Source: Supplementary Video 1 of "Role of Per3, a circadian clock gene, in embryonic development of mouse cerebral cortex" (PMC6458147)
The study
The authors use in utero electroporation of RNAi vectors in ICR mouse embryos to test whether the clock gene Per3 has a role in the positioning, migration and process growth of cortical excitatory neurons.

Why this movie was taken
It is the control for the time-lapse comparison with Per3-knockdown neurons. Cells in the ventricular zone were electroporated at E14.5 with pCAG-EGFP plus a control pSuper RNAi vector (no Per3 knockdown). Coronal cortical slices were cut at E16.5 and imaged for about 20 h. Green is EGFP, which fills the electroporated cells and their progeny; cells without plasmid are dark. According to the supplement, the field covers the upper intermediate zone to lower cortical plate; the boundary is not labelled. Single panel; the printed clock (read as h:min:s) runs from 00:09:10 to 19:54:20 over 78 frames, about 15 min apart. White arrows are drawn on the frames; their meaning is not stated, but they probably mark followed cells. No scale bar is visible.

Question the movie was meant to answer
How do control neurons in this region behave over about 20 h, in shape, position and direction of any movement?

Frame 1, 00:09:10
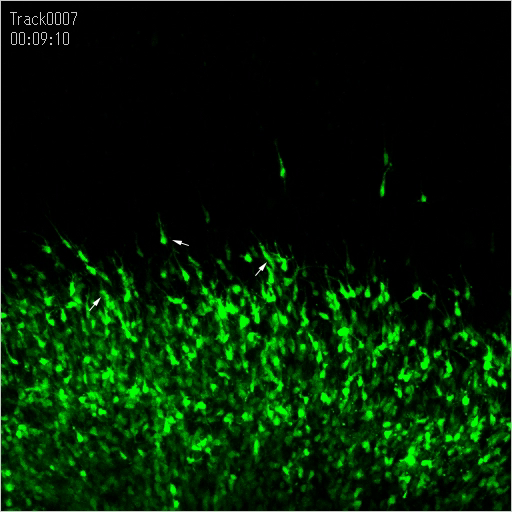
Newborn excitatory neurons in this cortical slice are travelling from their birthplace toward the pia. Radial glia in the ventricular zone took up the plasmids at E14.5 and passed EGFP to their progeny, mostly future upper-layer neurons. In developing cortex generally, such neurons pass through a multipolar stage in the intermediate zone, become bipolar, then climb radial glial fibres. The leading process extends, the centrosome advances into it, and microtubule motors and actomyosin bring the nucleus forward in steps. Later-born neurons thereby pass earlier-born ones, building layers inside-out. With Per3 intact, this slice provides the baseline for that behaviour.

Two days after electroporation, most labelled neurons are still crowded in the deeper tissue, where somata are round, irregular or elongated and their processes are hard to separate. At the front of the crowd, many have a tapered soma and a thin leading process pointing away from it, presumably toward the pia, as expected of bipolar migrating cells; a few neighbours bear several processes and look multipolar. A handful of neurons already lie well ahead. The dark territory around them is probably cortical plate packed with unlabelled, older neurons. Polarity suggests where these cells are heading, but one frame cannot show which are moving.

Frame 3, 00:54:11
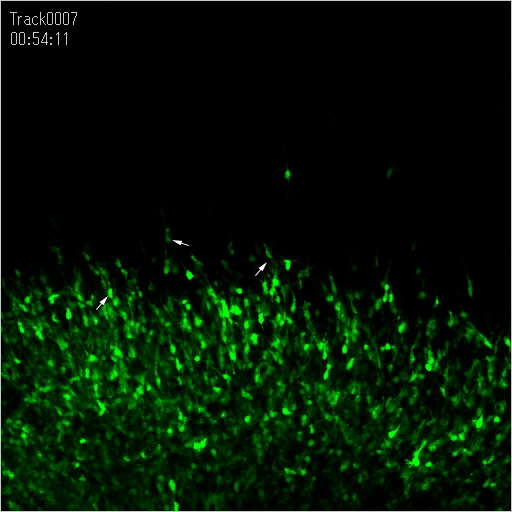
Most labelled neurons make little headway toward the pia in these 45 minutes, but one scout is caught in a nuclear advance. Its soma moves about one soma length pia-ward, mainly between 00:24 and 00:54, into a bent leading process whose tip hardly moves. That is how nucleokinesis looks in other cortical neurons: the leading process is laid down first, then the nucleus is drawn into it. A neuron just ahead of it keeps its depth as it dims, so this is not drift. The best-isolated scout and the arrowed neuron at the front's edge also hold their depth and shift slightly sideways together, which points to slice drift. They are probably in the waiting phase of saltatory migration.

Many cells dim together, most likely because the slice settled out of the focal plane, so thinner processes here cannot be read as retraction. Deep in the crowd, one bright cell changes from a compact mass to a spiky shape by 00:24, then shows a thick process toward the pia. That could be a multipolar neuron selecting a leading process, although refocusing or another cell type is possible.

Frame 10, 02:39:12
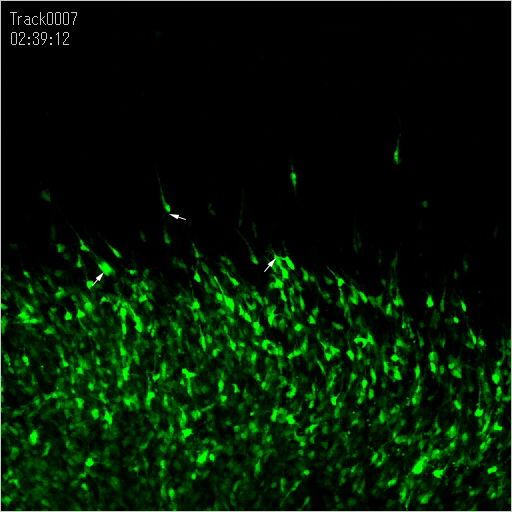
Some of the leading neurons now advance toward the pia, each on its own schedule. The frontmost arrowed neuron carries its soma forward by about two to three soma lengths behind a long, thin leading process, gaining ground slowly until about 02:09 and then more quickly by 02:24. The arrowed neuron at the edge of the crowd covers a similar distance mostly between 01:24 and 01:54, then nearly stops. That jump and pause fits saltatory nucleokinesis, with the earlier standstill as its waiting phase. In other migrating neurons, dynein and actomyosin move the nucleus; neither is visible here.

The outlying scout that had already jumped pauses until about 02:09, then moves pia-ward again and draws level with the parked neuron ahead of it. The deep crowd meanwhile slides the other way, away from the pia by nearly a soma length and sideways, and the bipolar scout sinks slightly too. The slice is probably settling or spreading, so it cannot explain the advances and if anything hides part of them. The third arrowed neuron makes little headway; short branches near it suggest an exploring leading process, though neighbours overlap. The scouts' processes look clearer partly because focus has recovered, so their growth cannot be judged.

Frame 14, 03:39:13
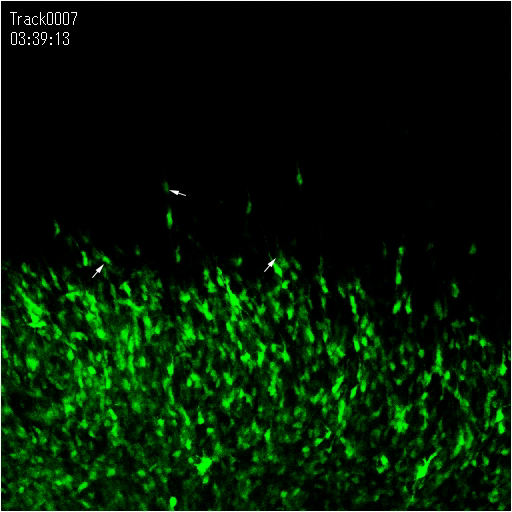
The frontmost arrowed neuron is still moving toward the pia but is slowing, as expected near the end of a nuclear advance. Its soma gains roughly one and a half to two soma lengths, most of it by 03:09, then almost stops. The most distant scout gains a similar distance by 03:24 and leaves behind the neuron that had been parked ahead of it, so one migrating neuron overtakes another that is waiting. The bipolar scout holds its depth and the deep tissue still slides slightly away from the pia, so the advances are real. Another neuron follows directly behind the frontmost one on nearly the same line; the two may share a radial glial fibre, though the glia are not visible.

At the crowd's edge, the left arrowed neuron changes from a compact to a spindle-shaped soma and creeps forward by less than a soma length, perhaps as its nucleus squeezes into the leading process. The third arrowed neuron stays put.

Scouts and processes vanish and return with focus, so their present loss is not retraction. The deep cell's compact-to-spiky change also alternates with focus, so my earlier suggestion that it was polarizing is weak.

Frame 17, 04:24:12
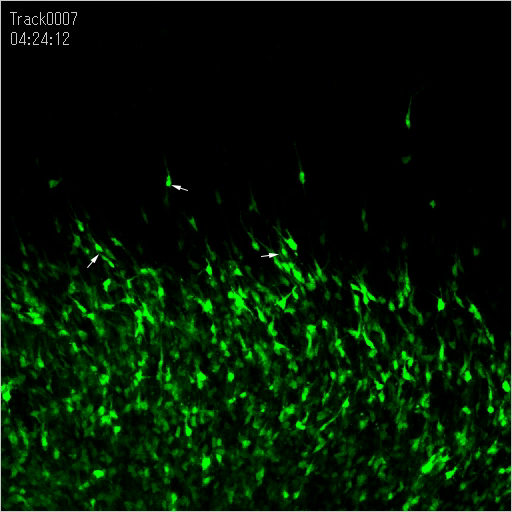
Most leading neurons are pausing: they keep a pia-directed leading process while the soma barely advances, as expected between nuclear jumps. The frontmost arrowed neuron gains at most about half a soma length, and the nearer bipolar scout holds its depth. The most distant scout is the exception. It fades with focus after 03:24, returns, and by 04:24 lies about a soma length closer to the pia behind a long leading process, so its advance continues while its neighbours wait. The neuron it overtook is visible again at the depth where it was parked.

The left arrowed neuron makes a short advance, under a soma length, by 03:54, then waits. The third arrowed neuron shifts no further than deep cells do, so it is still essentially parked. The follower behind the frontmost neuron may be closing the gap, but it fades as it does so.

At the crowd's edge, tilted spindle somata and processes lie roughly parallel, consistent with shared radial glial guidance, while cells just behind bear several branches, probably still multipolar. A change of focal plane sharpens their processes together, so these cannot be taken as new growth.

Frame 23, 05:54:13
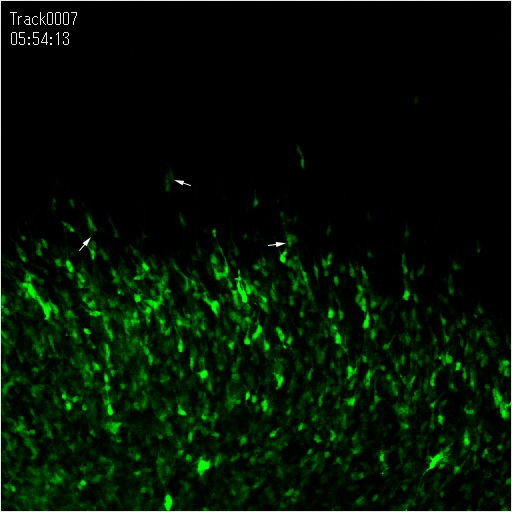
The neurons have swapped phases: the frontmost arrowed cell keeps pausing, with less than half a soma length gained, while cells that had been waiting now advance. The left arrowed neuron moves about two soma lengths toward the pia, mainly between 04:39 and 05:24, then slows. Its path follows its tilted leading process, supporting the idea of guidance along a radial track. The third arrowed neuron, parked until now, gains about one soma length from about 05:09.

The bipolar scout that had held its depth creeps forward by roughly a soma length, and the most distant neuron gains more, slowing after 05:24. Bright deep cells barely shift, so this is migration rather than drift. Such unsynchronised timing suggests that each neuron controls its own nucleokinesis. In the scout, the soma nears a process tip that hardly moves, as if the nucleus is being drawn into an existing process, although dimming may hide the true tip.

Brightness alternates with focus, so fading cells have not been lost.

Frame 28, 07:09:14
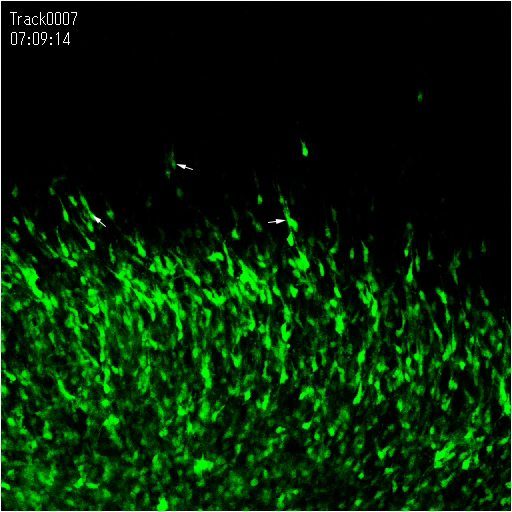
Several leading neurons are now in an advancing phase together. The third arrowed neuron, parked for hours, carries its soma roughly one and a half soma lengths pia-ward, most of it by 06:24, behind a pia-directed process. A second cell trails it closely. The frontmost arrowed neuron ends its pause, gaining about one soma length in two small steps separated by a stall around 06:39. The neuron behind it moves farther and narrows the gap, which fits a shared radial track but does not prove one. The left arrowed neuron advances about one soma length early, then waits.

The bipolar scout also advances by about a soma length, while the most distant neuron barely moves and a bright deep cell holds its depth, so simple slice drift cannot explain these gains. The scout's leading process reaches farther ahead; extension before the next nuclear step is plausible, but clearer focus may simply reveal its tip.

Many tilted bipolar cells sharpen together, so they cannot be counted as new arrivals.

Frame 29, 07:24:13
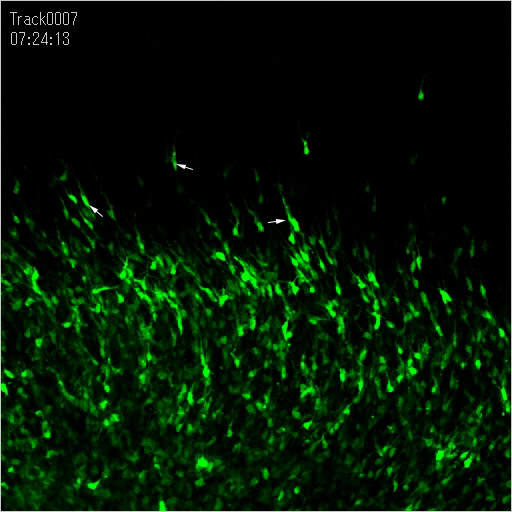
Most leading neurons hold position over these 15 minutes, with pia-directed leading processes in place while the nucleus waits. The frontmost and third arrowed neurons, the bipolar scout and the most distant neuron all shift by much less than a soma length. The left arrowed neuron may be the exception: its soma appears up to one soma length nearer the pia, along its tilted process, but close neighbours make its identity uncertain.

The tissue has come into sharper focus, so newly visible processes, including the distant neuron's long one, are not evidence of growth. They do show that this neuron is still polarized like a migrating cell. The scout's process now looks forked near its soma, perhaps a side branch sampling another path.

Deeper, branched cells and one lying sideways sit among radially aligned bipolar neurons, consistent with mixed multipolar and bipolar stages. The sideways cell is probably an excitatory neuron not yet aligned, since cortical electroporation largely spares interneurons, but no turning is seen.

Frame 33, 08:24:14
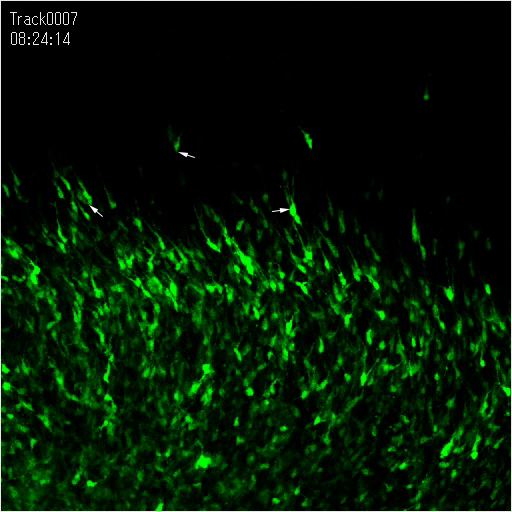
The leading neurons take short, separately timed steps toward the pia, again consistent with saltatory nucleokinesis. The frontmost arrowed neuron waits until 07:39, moves its soma about one soma length by 07:54, then stalls. The third arrowed neuron is still through that jump and makes its own step, just under a soma length, between 07:54 and 08:09, then pauses. Its follower closes in until the two somata touch or overlap, as neurons queued on one radial fibre might. A bright group of somata at the crowd's edge also gains roughly a soma length.

The bipolar scout creeps forward about half a soma length, while the left arrowed and most distant neurons gain little depth. With the bright deep cell also stationary, bulk drift cannot explain the steps.

The frontmost neuron now appears to have two diverging extensions. Its leading process may be branching, but the fainter one could belong to a neighbour coming into focus, perhaps its former follower.

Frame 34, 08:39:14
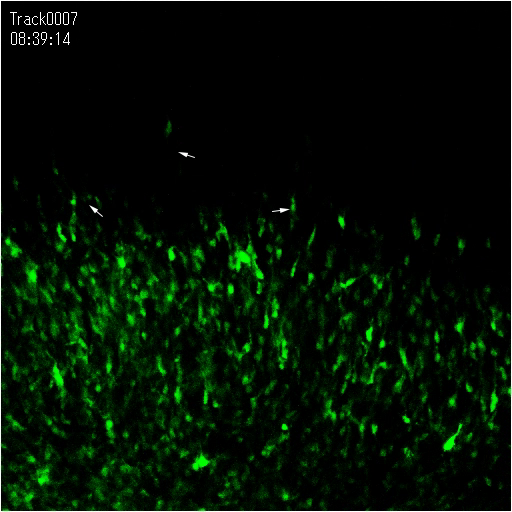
No neuron can be shown to have migrated in these 15 minutes, because the focal plane has shifted and a different layer of cells is in view. The most distant neuron vanishes, the bipolar scout nearly does, and fine processes fade across the whole crowd at once. This is too widespread and abrupt to be coordinated retraction. The deep bright cell keeps its place, so the tissue itself has not moved far.

One earlier doubt is now largely settled: the frontmost neuron's fainter "extension" was probably a second neuron, since a spindle-shaped soma now stands almost where it was, while the arrowed soma is no longer visible. It may be the former follower, but its identity is uncertain.

At this level, many spindle somata in the crowd still lie roughly along the radial axis, some less tilted than those seen before. Radial alignment therefore extends through the slice's thickness, perhaps following glial fibres that run at slightly different angles.

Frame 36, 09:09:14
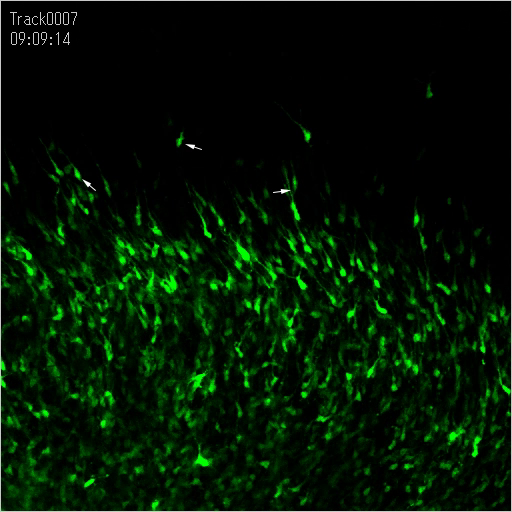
Most leading neurons are between nuclear jumps by the end of this half hour, keeping their leading processes aimed toward the pia while their somata wait. The bipolar scout reappears by 08:54 and then holds its depth, as does the frontmost arrowed neuron. The left arrowed neuron, by contrast, reappears at 08:54 apparently one to one and a half soma lengths closer to the pia than when it was last in focus, then gains only about half a soma length. It probably jumped while out of the focal plane, though crowding makes its identity uncertain. The third arrowed neuron likewise advances, mainly before 08:54, to about a soma length ahead of its follower, and there too the close neighbours blur distance and identity.

The return of the frontmost arrowed soma confirms that it never left: the spindle-shaped neuron seen earlier lies ahead of it and fades as it brightens. That neuron is therefore probably not the former follower, as I suggested.

Parallel, tilted leading processes sharpen all along the crowd's edge, so their abundance is not sudden growth. Their shared tilt, steeper than at the previous level, supports glial guidance at slightly different angles through the slice.

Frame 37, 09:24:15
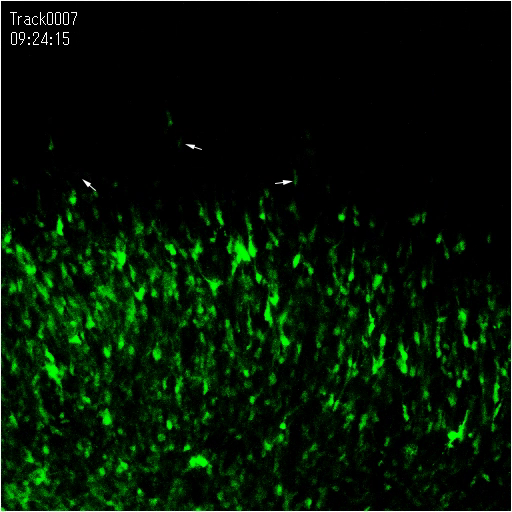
No migration can be established over these 15 minutes, because a different level of the slice has come into focus. The bipolar scout fades to a trace, the most distant neuron disappears, and the tilted leading processes along the crowd's edge vanish together, too abruptly for coordinated retraction. Several bright deep cells and the large bright cell near the crowd's edge keep their places, so the tissue has not moved far.

The frontmost arrowed neuron is still faintly present at its earlier depth, with the spindle-shaped neuron now brighter just ahead. Seeing both confirms two neurons at different levels. The third arrowed soma may have edged pia-ward by about half a soma length, but it is too dim to call a nuclear step.

Here many somata look short or irregular, and a few have several processes. Some are probably multipolar, but others may be bipolar cells whose processes leave the plane. The deep cell is compact again, another sign that its changing shape mainly tracks focus.

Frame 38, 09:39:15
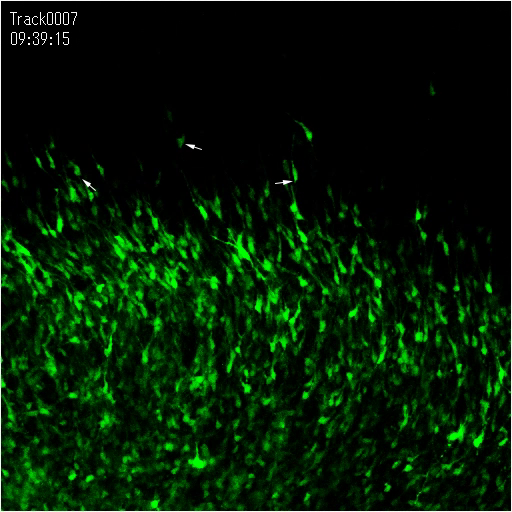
Most leading neurons appear to be waiting between nuclear jumps, still polarized toward the pia. The bipolar scout reappears at almost the depth of its earlier trace, with a bent, pia-directed leading process, and the frontmost arrowed soma has barely shifted. The third arrowed neuron is at most about half a soma length farther on, too little to call a step across a focal change. The left arrowed and most distant neurons are visible again, showing that they had not been lost, but any movement while they were out of focus cannot be timed.

Behind the third arrowed neuron, several elongated somata lie nearly in line, consistent with neurons queued along one radial fibre, though the glia are unlabelled.

The large bright cell at the crowd's edge now shows diverging pia-directed processes and one pointing deeper. It may be a multipolar neuron, but overlapping cells are possible. These processes, like the deep cell's single pia-directed one, sharpen along with the whole crowd's, so they do not show new growth.

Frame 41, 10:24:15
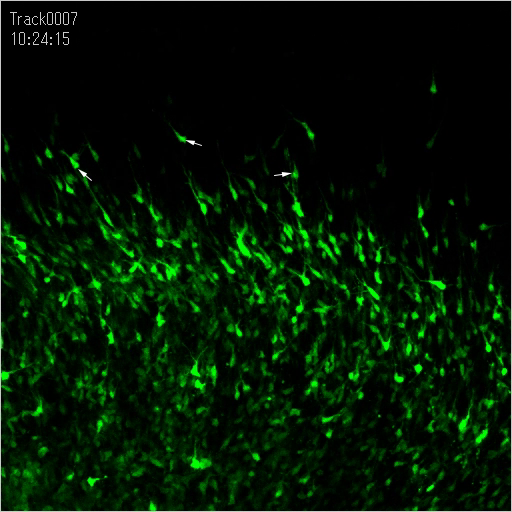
One neuron in the front of the crowd, deeper than the left arrowed cell, is now migrating while most leading neurons wait. From 09:54 its spindle-shaped soma glides about one to one and a half soma lengths pia-ward along a long, tilted leading process. That process points toward the left arrowed soma, which itself gains at most about a soma length, mainly after 10:09. Both may follow the same glial path. The other two arrowed neurons, the bipolar scout and the most distant neuron stay at their depths, so drift is not the cause.

The large bright cell at the crowd's edge changes shape without advancing: its diverging processes give way to one stout, slightly forked pia-directed process by 10:24. Because neighbours stay fairly sharp after 09:54, this may be real pruning toward one leading process, though rotation or overlap could mimic it. Deeper, a branched mass resolves into a soma with forked, pia-directed processes above a second body. This may be a multipolar neuron polarizing or two neighbours separating.

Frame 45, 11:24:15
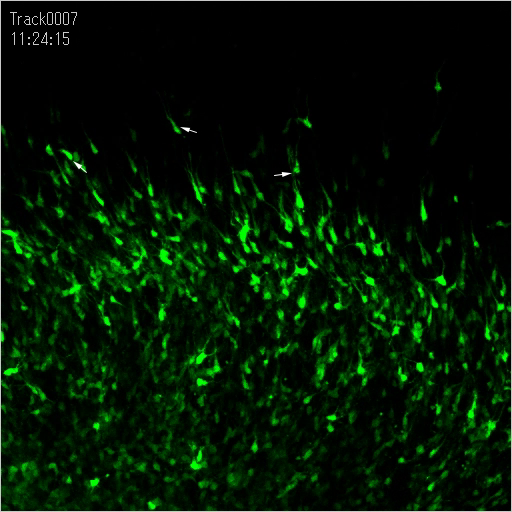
Several leading neurons take nuclear steps at different times. The spindle-shaped neuron below the left arrowed cell moves first, gaining about two soma lengths by 10:54 and then waiting. The frontmost arrowed cell follows, gaining most of a soma length after 10:54, most clearly by 11:24. The left arrowed cell gains about half a soma length, and what looked like one soma there resolves into two or three touching somata, so its identity is uncertain. The third arrowed neuron barely moves while its follower closes in. The most distant and bright deep cells hold their depth, so these are separately timed steps, not drift.

The bipolar scout advances about a soma length to the bend in its leading process, then looks compact and branched, perhaps choosing a new path.

In the crowd, one soma followed throughout replaces a single pia-directed process with several branches by 11:24, probably multipolar-style exploration, though rotation could contribute. The large bright cell regains several pia-directed branches, so the pruning I suggested was not lasting and may have been overlap or focus.

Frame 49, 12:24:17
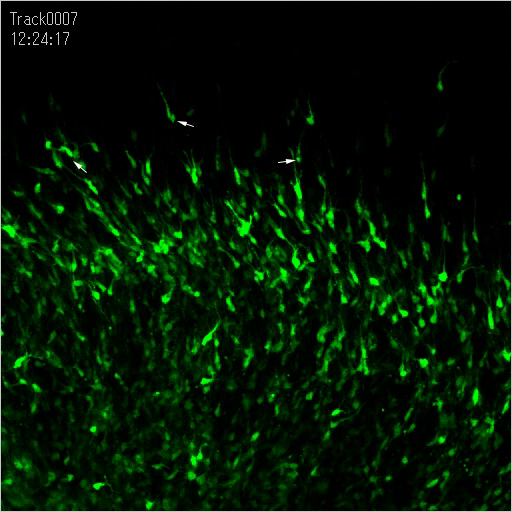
A neuron in the deeper crowd now appears to switch from multipolar to bipolar form and then start migrating. At 11:24 this branched cell bears diverging processes; by 11:39 one long, stout pia-directed process dominates. The tip then barely moves while the soma advances into the process, mostly after 11:54, gaining about one and a half to two soma lengths and becoming a slim spindle. That order fits the centrosome and microtubules being organized behind one process before the nucleus is pulled forward, though neither is labelled. The body just beneath it stays put, which argues against drift and supports my earlier suggestion that the branched mass included a polarizing neuron.

At the front, the frontmost and third arrowed neurons each creep forward about a soma length, with the third cell's follower keeping pace. The left arrowed cell waits. The bipolar scout, compact and branched before, shows upright pia-directed processes again but gains little depth, so it has probably repolarized before its next step.

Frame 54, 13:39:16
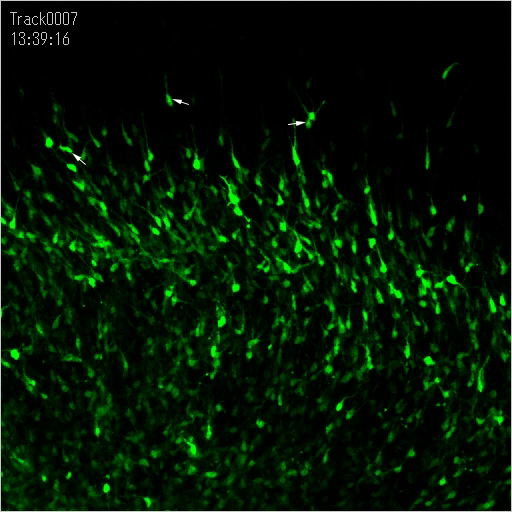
The third arrowed neuron makes its longest recent run, carrying its soma roughly two to three soma lengths pia-ward in steps clearest by 12:39, 13:09 and 13:39. It reaches the bipolar scout, which holds its depth, so the neuron is closing a real gap rather than drifting. Its follower advances a similar distance, supporting a shared glial track. The scout's processes diverge again, so my suggestion that it had repolarized looks premature.

The frontmost arrowed neuron steps forward mostly by 12:39, then creeps, while the left arrowed cell waits. The most distant neuron changes from a rounded soma to a curved, elongated one as it moves into its bent leading process, whose tip barely shifts. This suggests nuclear translocation along an established process.

The large bright cell at the crowd's edge now elongates and finally advances, by roughly one to two soma lengths. Its several pia-directed branches are probably giving way to migratory polarity, though overlap remains possible. Small beads left behind it after 13:09 could be a thin, varicose trailing process or shed fragments.

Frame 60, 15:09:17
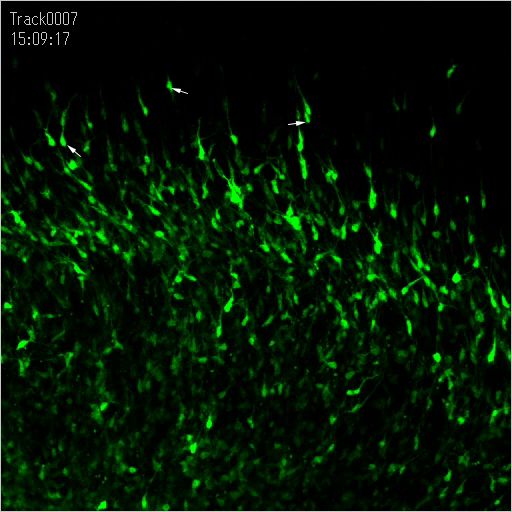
Two bright cells at the edge of the crowd look elongated while advancing and branched while pausing. A stout neuron below the third arrowed cell's column carries its soma about two soma lengths pia-ward as an elongated body, mostly by 14:39, then slows and becomes spiky. The large bright cell beside it stalls and branches again after 14:24, so the lasting migratory polarity I suggested for it looks premature. Probably each is re-exploring before its next step, though overlapping cells could add branches.

The neuron that polarized between 11:24 and 12:24 lies deeper. It has lost its single stout process and bears several thin ones, yet its soma still gains about one to one and a half soma lengths, mostly after 14:24, beneath a long curved process. So branching slows a neuron but need not stop it.

The left arrowed soma turns from sideways to upright with a long pia-directed process, gaining under a soma length; sharper focus may have revealed that process. The frontmost arrowed neuron waits, then steps forward about a soma length after 14:24. The third arrowed neuron holds beside or overlapping the scout while its follower and a second neuron behind close in, strengthening the case for a shared glial track. The most distant neuron gains little, arguing against bulk drift.

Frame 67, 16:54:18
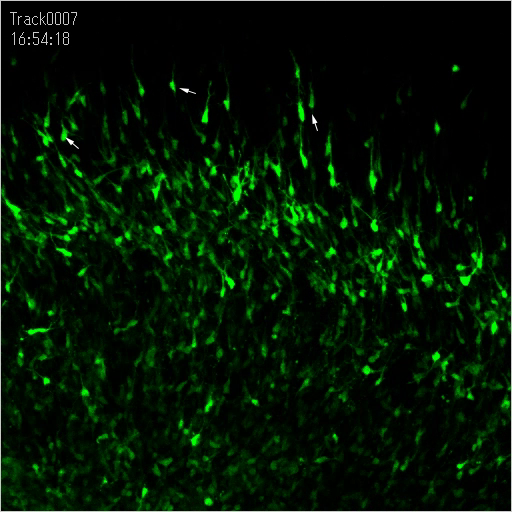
Many leading neurons are now climbing toward the pia while the frontmost and left arrowed cells wait. Two bipolar neurons between the frontmost and third arrowed cells each gain two to three soma lengths behind long leading processes, and the third arrowed neuron's follower gains about as much. One cell, probably the scout, pulls ahead as the dimmer arrowed cell, advancing more slowly, lags beside it; their overlap leaves identities uncertain. Deeper labelled somata creep pia-ward by only about half a soma length, and the waiting cells hold, so simple drift cannot produce these gains.

The most distant neuron stops and changes form. Between 15:24 and 15:54 it loses its bent leading process and becomes a compact, bright body that no longer moves, while spindle-shaped neighbours stay sharp. It may be ending migration, or rounding up under stress; its process could also have turned out of the plane.

The large bright cell stays parked and shows a fan of fine pia-directed processes by 16:54, again pairing branching with pausing. A long, beaded process pointing deeper appears by 16:39 and is reduced to scattered beads by 16:54. It may be a transient trailing process or early axon, since multipolar neurons start axons before radial migration (PMC4231986), but stress or loss of focus is possible. The stout neuron beside it now resolves into several parallel somata, so the shape switching I described there was probably partly overlapping cells. The deeper neuron that polarized earlier creeps one and a half to two soma lengths under short, forked processes.

